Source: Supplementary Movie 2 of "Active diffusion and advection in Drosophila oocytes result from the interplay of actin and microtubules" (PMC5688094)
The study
The authors film living Drosophila egg chambers in mid-oogenesis (stage 9) and use image analysis (differential dynamic microscopy and particle image velocimetry) to measure the motion of vesicles and of the cytoplasmic F-actin network, under drug and genetic changes to the cytoskeleton.

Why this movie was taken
It shows an oocyte without microtubules, to compare with untreated controls. Microtubules were depolymerised with colchicine, most likely by feeding the females for 16 h as in the related Figure 3; the movie legend does not give the method. Treated cells were chosen by a nucleus detached from the anterior membrane. Left panel: UTRN.GFP, which binds F-actin but not actin monomers (white = F-actin), confocal, single plane. Right panel: DIC of the same egg chamber, imaged simultaneously, showing unlabelled vesicles. 50 frames, about 10.4 s apart by the printed clock (legend says 10.2 s), 0 to 509.6 s. No scale bar.

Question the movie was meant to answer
How do cytoplasmic F-actin and vesicles look and behave over time in an oocyte lacking microtubules?

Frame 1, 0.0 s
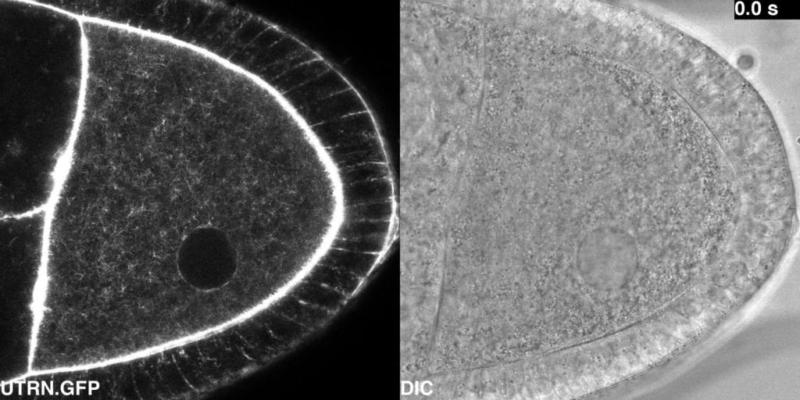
The oocyte occupies the posterior of this egg chamber, with nurse cells abutting its anterior side and a columnar follicular epithelium wrapped around the rest. In normal stage 9 oocytes, microtubules hold the nucleus at the anterior-dorsal corner, and kinesin-1 moving along them stirs the cytoplasm in slow, uncoordinated flows. A mesh of actin filaments, which other work shows is assembled by Cappuccino and Spire, also fills the cytoplasm and restrains those flows (PMC2034408). With microtubules removed, the experiment asks what the mesh does by itself and whether it can still move vesicles.

The nucleus lies free in the cytoplasm, well away from the nurse cell border. That fits effective depolymerisation, although one frame cannot show whether it detached or never migrated, since drug feeding can also block migration (PMC2034408). F-actin nevertheless persists, as in fixed colcemid-treated egg chambers (PMC2034408). UTRN.GFP marks a thick bright rim, probably oocyte cortex plus facing follicle cell apices, and, throughout the ooplasm, a fine tangle of short filaments and brighter foci. The adjoining nurse cell cytoplasm shows little comparable signal. A thin, patchy actin rim surrounds the nucleus, whose interior shows no filaments. Vesicles pack the cytoplasm in DIC, with coarser granules, perhaps yolk, concentrated near the posterior and lateral cortex. Following frames must show whether filaments or vesicles move.

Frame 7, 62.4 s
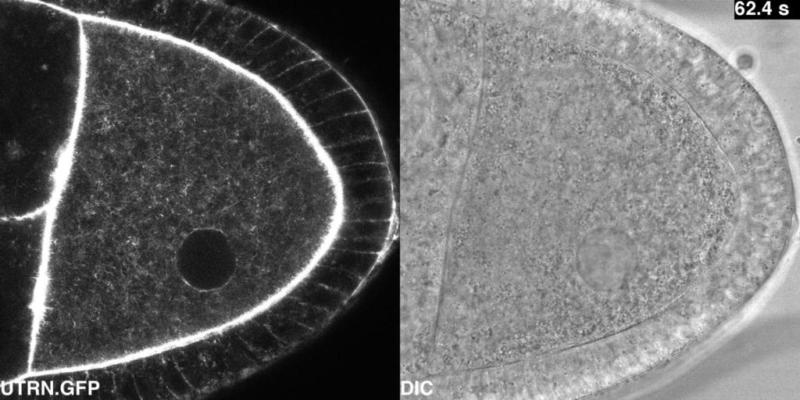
The actin mesh keeps rearranging without microtubules, while the oocyte shows no sign of bulk streaming. UTRN.GFP clusters anterior to the nucleus are still recognisable after about 10 s but lose their form over the next 10–20 s, and new ones appear elsewhere, including a bright tangle near the nurse cell border by 62.4 s. Overall mesh density stays similar, so filament gain and loss appear roughly balanced. Polymerisation and disassembly could produce this, as could motors or thermal agitation shifting filaments, or filaments passing through the single confocal plane; these frames cannot separate them.

The nucleus barely shifts, and the cortex keeps its shape, so the remodelling is local and has no obvious common direction. Vesicles change far less than actin does: in DIC most of the fine pattern is still recognisable after 10 s, and small groups of vesicles shift only slightly. The vesicles therefore jostle in place while the filaments around them are rearranged. Vesicles caught in the mesh would probably be moved as it rearranges, but a causal link needs actin disruption to test.

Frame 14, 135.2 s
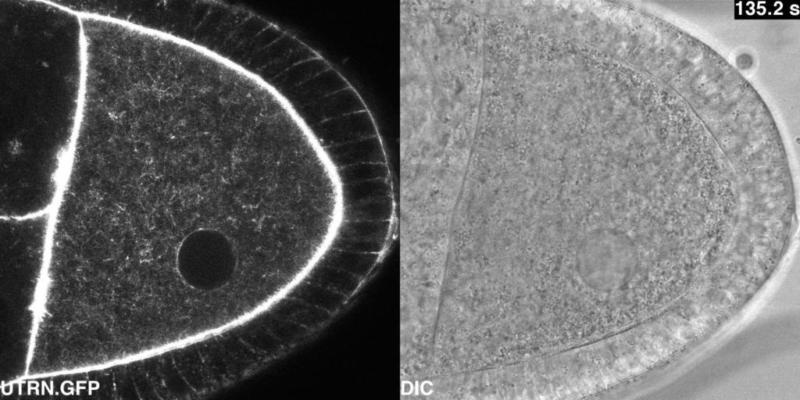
The actin mesh keeps turning over its fine structure while the cytoplasm as a whole stays in place. Between the nurse cell border and the nucleus, UTRN.GFP-marked filaments and small foci change arrangement in nearly every frame, without lasting thickening, thinning or travel toward one side. The tangle near the nurse cell border refines my earlier estimate: its internal pattern changes within 10–20 s, but a bright patch stays at about the same site through 135.2 s. Actin may therefore be repeatedly assembled or gathered there, although filaments entering and leaving the focal plane could contribute.

That patch and the nucleus hardly move over 73 s, which argues against appreciable streaming, as expected without microtubule-based kinesin transport; very slow drift would need velocimetry to exclude. In DIC, fine vesicle texture still changes while the coarser granules remain concentrated posteriorly and laterally. Vesicles are therefore probably jiggling locally rather than being redistributed, but whether actin or thermal motion drives them remains unresolved.

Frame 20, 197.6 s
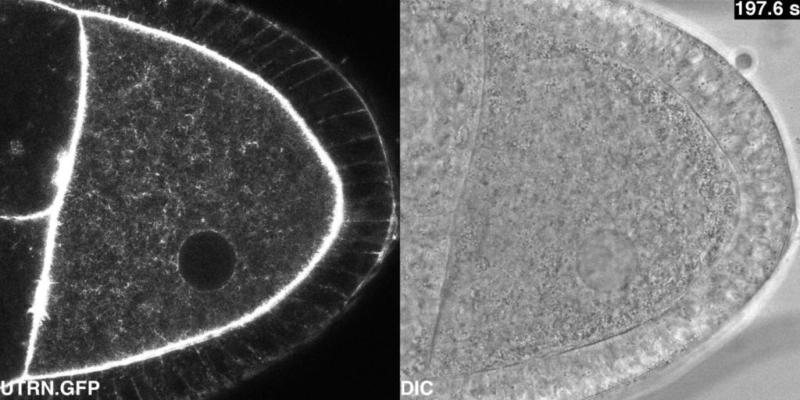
The cytoplasmic actin mesh keeps renewing its local structure while actin at the cortex persists. A UTRN.GFP cluster just anterior to the nucleus is still recognisable at 145.6 s, but breaks up over the next 10–20 s without moving off in any direction. The bright patch near the nurse cell border also proves impermanent: it has dispersed by about 166 s. A neighbouring cluster, farther from the border, behaves differently. It is an arc at 145.6 s, draws out into a thin oblique strand at 166.4 s, and is still a strand with side tufts at 197.6 s. Actin can thus stay concentrated around one place for about 50 s while its filaments are rearranged.

Short actin spikes on the anterior cortex remain for tens of seconds, so cortical actin is probably more heavily crosslinked and anchored than the mesh. The whole oocyte meanwhile spreads slowly, its dorsoventral width having grown about 2% since the start, and mesh and vesicles on either side of the midline move apart with the cortex. This looks like gentle flattening of the egg chamber rather than streaming, and is far too slow to cause rearrangements within 10 s. In DIC, vesicle texture still changes locally, so the driver of vesicle motion remains open.

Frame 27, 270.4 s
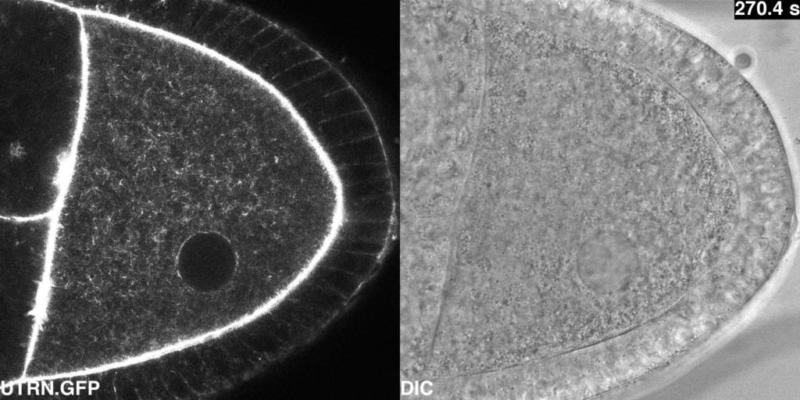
The mesh behaves like a steady state: many filaments and clusters are short-lived, but the network they form is not. A strand anterior to the nucleus is distinct at 197.6 and 208 s but has faded by about 218 s. A compact focus in the anterior half holds its site from 239.2 to 260 s and is no longer distinct at 270.4 s. Such local gains and losses leave the overall density and contrast of the mesh almost unchanged, which is what continued nucleation balanced by disassembly would give, although movement through the plane still contributes an unknown share.

The egg chamber keeps spreading slowly, its oocyte now about 3% wider dorsoventrally than at the start. A UTRN.GFP aggregate in the neighbouring nurse cell has brightened gradually since the first frames, and the nuclear outline has shrunk by about 4%. Slow flattening that carries structures through the focal plane probably explains these changes, rather than aggregate growth or nuclear shrinkage. It cannot easily explain filament patterns that change within 10–20 s.

The nucleus keeps its place in the surrounding cytoplasm with its patchy actin rim, and the coarse granules remain peripheral while fine vesicle texture changes, again without visible streaming.

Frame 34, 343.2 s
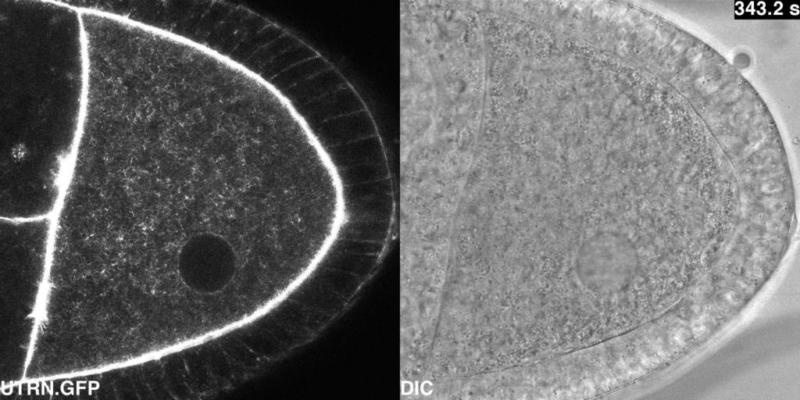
The actin mesh continues its local turnover, with no sign so far that losing microtubules makes it collapse, coarsen or flow. Midway between the nurse cell border and the posterior cortex, above the nucleus, a UTRN.GFP-marked cluster appears as a branched strand at 312.0 s, a compact star at 322.4 s and a looser knot at 332.8 s, then is no longer distinct at 343.2 s. It changes shape within about 10 s while holding its site, which fits filaments being assembled, lost or pulled locally rather than swept along.

The nucleus stays in place and its outline keeps nearly the same size, but its actin rim becomes faint by 332.8 s, no brighter than the mesh around it. The nurse cell aggregate goes on brightening as it has since early in the movie. The rim may be losing filaments, or the slowly spreading egg chamber may be carrying the nucleus relative to the focal plane; one plane cannot separate these.

Fine vesicle texture still changes without visible streaming, and coarse granules remain peripheral.

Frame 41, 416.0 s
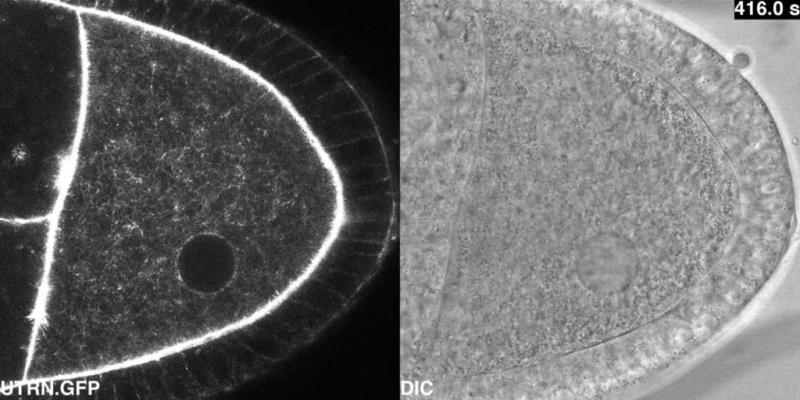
The mesh keeps remodelling around sites that can outlast individual filament arrangements. Two UTRN.GFP clusters anterior to the nucleus stay recognisable to 416.0 s while changing outline and barely moving. One, level with the upper edge of the nucleus, is present from about 364 s, and the other, nearer mid-oocyte, from about 374 s. So although much of the fine texture changes within 10–20 s, some foci last at least 40–50 s. These may be crosslinked nodes or places of repeated nucleation; this marker cannot tell which. Their nearly fixed positions again argue against streaming.

The nucleus stays in place and its actin rim becomes clearer again, while its outline does not grow back. The rim's fading and return are therefore probably not a simple reversal of focus, and may include local gain and loss of perinuclear filaments. The nurse cell aggregate fluctuates without returning to its early dimness.

Fine vesicle texture still changes locally, and the coarse granules remain peripheral, so vesicles are probably agitated without net transport; whether actin drives this remains open.

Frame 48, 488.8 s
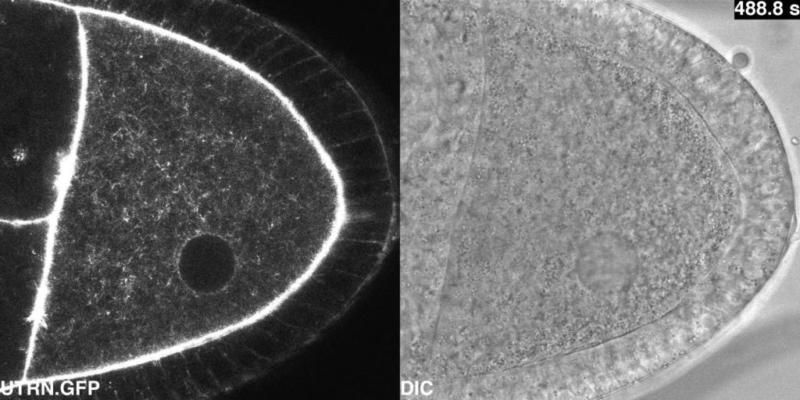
The mesh keeps renewing its filaments while some actin-rich sites outlast several rearrangements. The UTRN.GFP cluster anterior to the nucleus, level with its upper edge, stays within a small area as a changing branched tangle until 457.6 s, so this site has held actin for about 90 s since 364 s. From about 468 s the signal lies slightly farther from the nucleus, about a seventh of a nuclear diameter away, and is a compact bright spot by 478.4 s; the tangle may have condensed there or a neighbouring focus may have replaced it. A local nucleation site or a crosslinked node that exchanges filaments could explain the persistence, but the marker cannot tell them apart. Other structures are briefer: a focus in mid-oocyte is distinct at 426.4 and 436.8 s but gone by 457.6 s.

Strands gather just above the nucleus from about 437 s, including a thin, straight one reaching toward the posterior at 457.6–468 s, roughly a nuclear diameter long. Bright clusters stand out slightly more from the surrounding mesh than before, while mean density stays similar. The mesh may be becoming a little more clumped, or the optical section may have changed.

The nucleus keeps its position although its actin rim loses a bright spot, so local actin turnover does not visibly displace it. Fine vesicle texture still changes without streaming, so agitation persists without microtubules; whether actin drives it still requires actin disruption.

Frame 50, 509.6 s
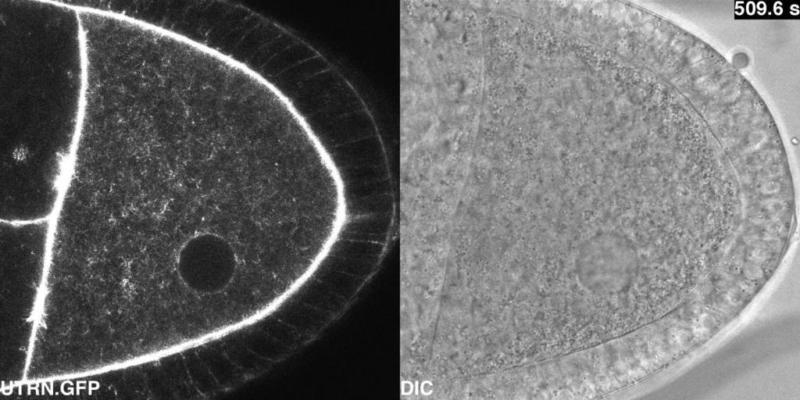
The oocyte ends the movie with its actin mesh still remodelling and no net flow. The compact UTRN.GFP spot anterior to the nucleus, near the level of its upper edge, loosens by 499.2 s and is replaced by smaller tufts around the site by 509.6 s, so this longer-lived site is not permanent either. The strand reaching toward the top of the nucleus is lost within 10 s, leaving a small focus that holds its place. A new branched cluster in mid-oocyte and an older one level with the lower nucleus both persist to the end, changing outline but hardly moving.

Without microtubules, then, the mesh neither collapses nor streams over about 510 s; continued nucleation and disassembly probably maintain it, with some contribution from filaments crossing the focal plane. The only ordered motion is the slow spreading of the whole oocyte, 4–5% wider dorsoventrally by the end, which mesh and vesicles share.

Beyond that spreading, vesicles jiggle in place: part of their pattern is still recognisable after several minutes. Across the movie their small shifts also tend to match the shifts of the actin in the same place over the same 10 s, a weak but reproducible correlation (about 0.25, against near zero when frames or places are mismatched). Mesh and vesicles are therefore mechanically linked to some degree, or are moved together by the same cytoplasm. This makes actin a more plausible driver but does not show which moves which; actin disruption is needed for that.

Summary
In a stage 9 oocyte, microtubules normally anchor the nucleus and support kinesin-driven slow flows, while a Cappuccino- and Spire-dependent actin mesh fills the cytoplasm and restrains flow (PMC2034408). In this colchicine-treated oocyte the nucleus lies free of the anterior membrane from 0.0 s, yet the mesh marked by UTRN.GFP is present and persists to 509.6 s. Much of its fine structure changes within 10–20 s, but mean density stays similar; bright clusters stand out slightly more after about 410 s. Some foci last 40–50 s, and one site anterior to the nucleus keeps signal for about 90 s (364–458 s) before shifting slightly and loosening by 499–510 s. Balanced assembly and disassembly probably maintain the mesh. Vesicles jiggle in place while coarse granules stay peripheral. The oocyte widens dorsoventrally by 4–5%, carrying mesh, vesicles and nucleus along; this looks like slow flattening of the egg chamber rather than transport.

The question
The movie answers it largely for behaviour and only partly for cause. Cytoplasmic F-actin remains a dispersed, constantly rearranging mesh without microtubules, and no streaming is visible. After 10 s the actin pattern correlates with itself at about 0.66, the vesicle pattern at about 0.9. In the study's untreated oocyte (Supplementary Movie 1) these are 0.55 and 0.80, and in its ATP-depleted one (Supplementary Movie 4) 0.92 and 0.97. So vesicle and mesh motion look reduced but not abolished without microtubules, and the remainder exceeds that in the ATP-depleted cell, which argues against purely thermal motion. Local vesicle shifts here also match local actin shifts weakly (correlation about 0.25). In Supplementary Movie 5, a spire mutant with colchicine, lacking mesh and microtubules, shows much less vesicle change after about 10 s than its control (correlation 0.96 against 0.79). Together these support the active mesh as a driver of vesicle motion. Each condition is one oocyte, magnification may differ, and ATP loss stops other processes too, so this is support rather than proof.

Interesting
First, some actin foci outlast their filament arrangements, notably the roughly 90 s site. They could be nucleation sites or crosslinked nodes. I am moderately sure of the persistence, not of its cause; faster volumetric imaging with labelled Spire or Cappuccino, plus photobleaching, would test it.

Second, short actin spikes at the oocyte–nurse cell border become more distinct between 0.0 and 416.0 s and remain at 509.6 s. They may be growing cortical bundles or microvilli. Confidence is low, because the slow flattening could carry them into the plane and their cell of origin is unresolved; z-stacks with a membrane marker and labelling of one cell type would help.

Third, the mesh is sharply confined to the oocyte. The adjoining nurse cell has little, apart from an aggregate that is faint at 0.0 s and several times brighter by the end, perhaps as it enters the plane. Other work also finds no mesh in nurse cells, although tagged Cappuccino is spread through both cell types and a truncated form induces an ectopic mesh there (PMC2034408). Nucleator activity may therefore matter more than amount. The contrast is clear, the cause a guess; activated nucleators expressed in nurse cells and imaged live would test it.

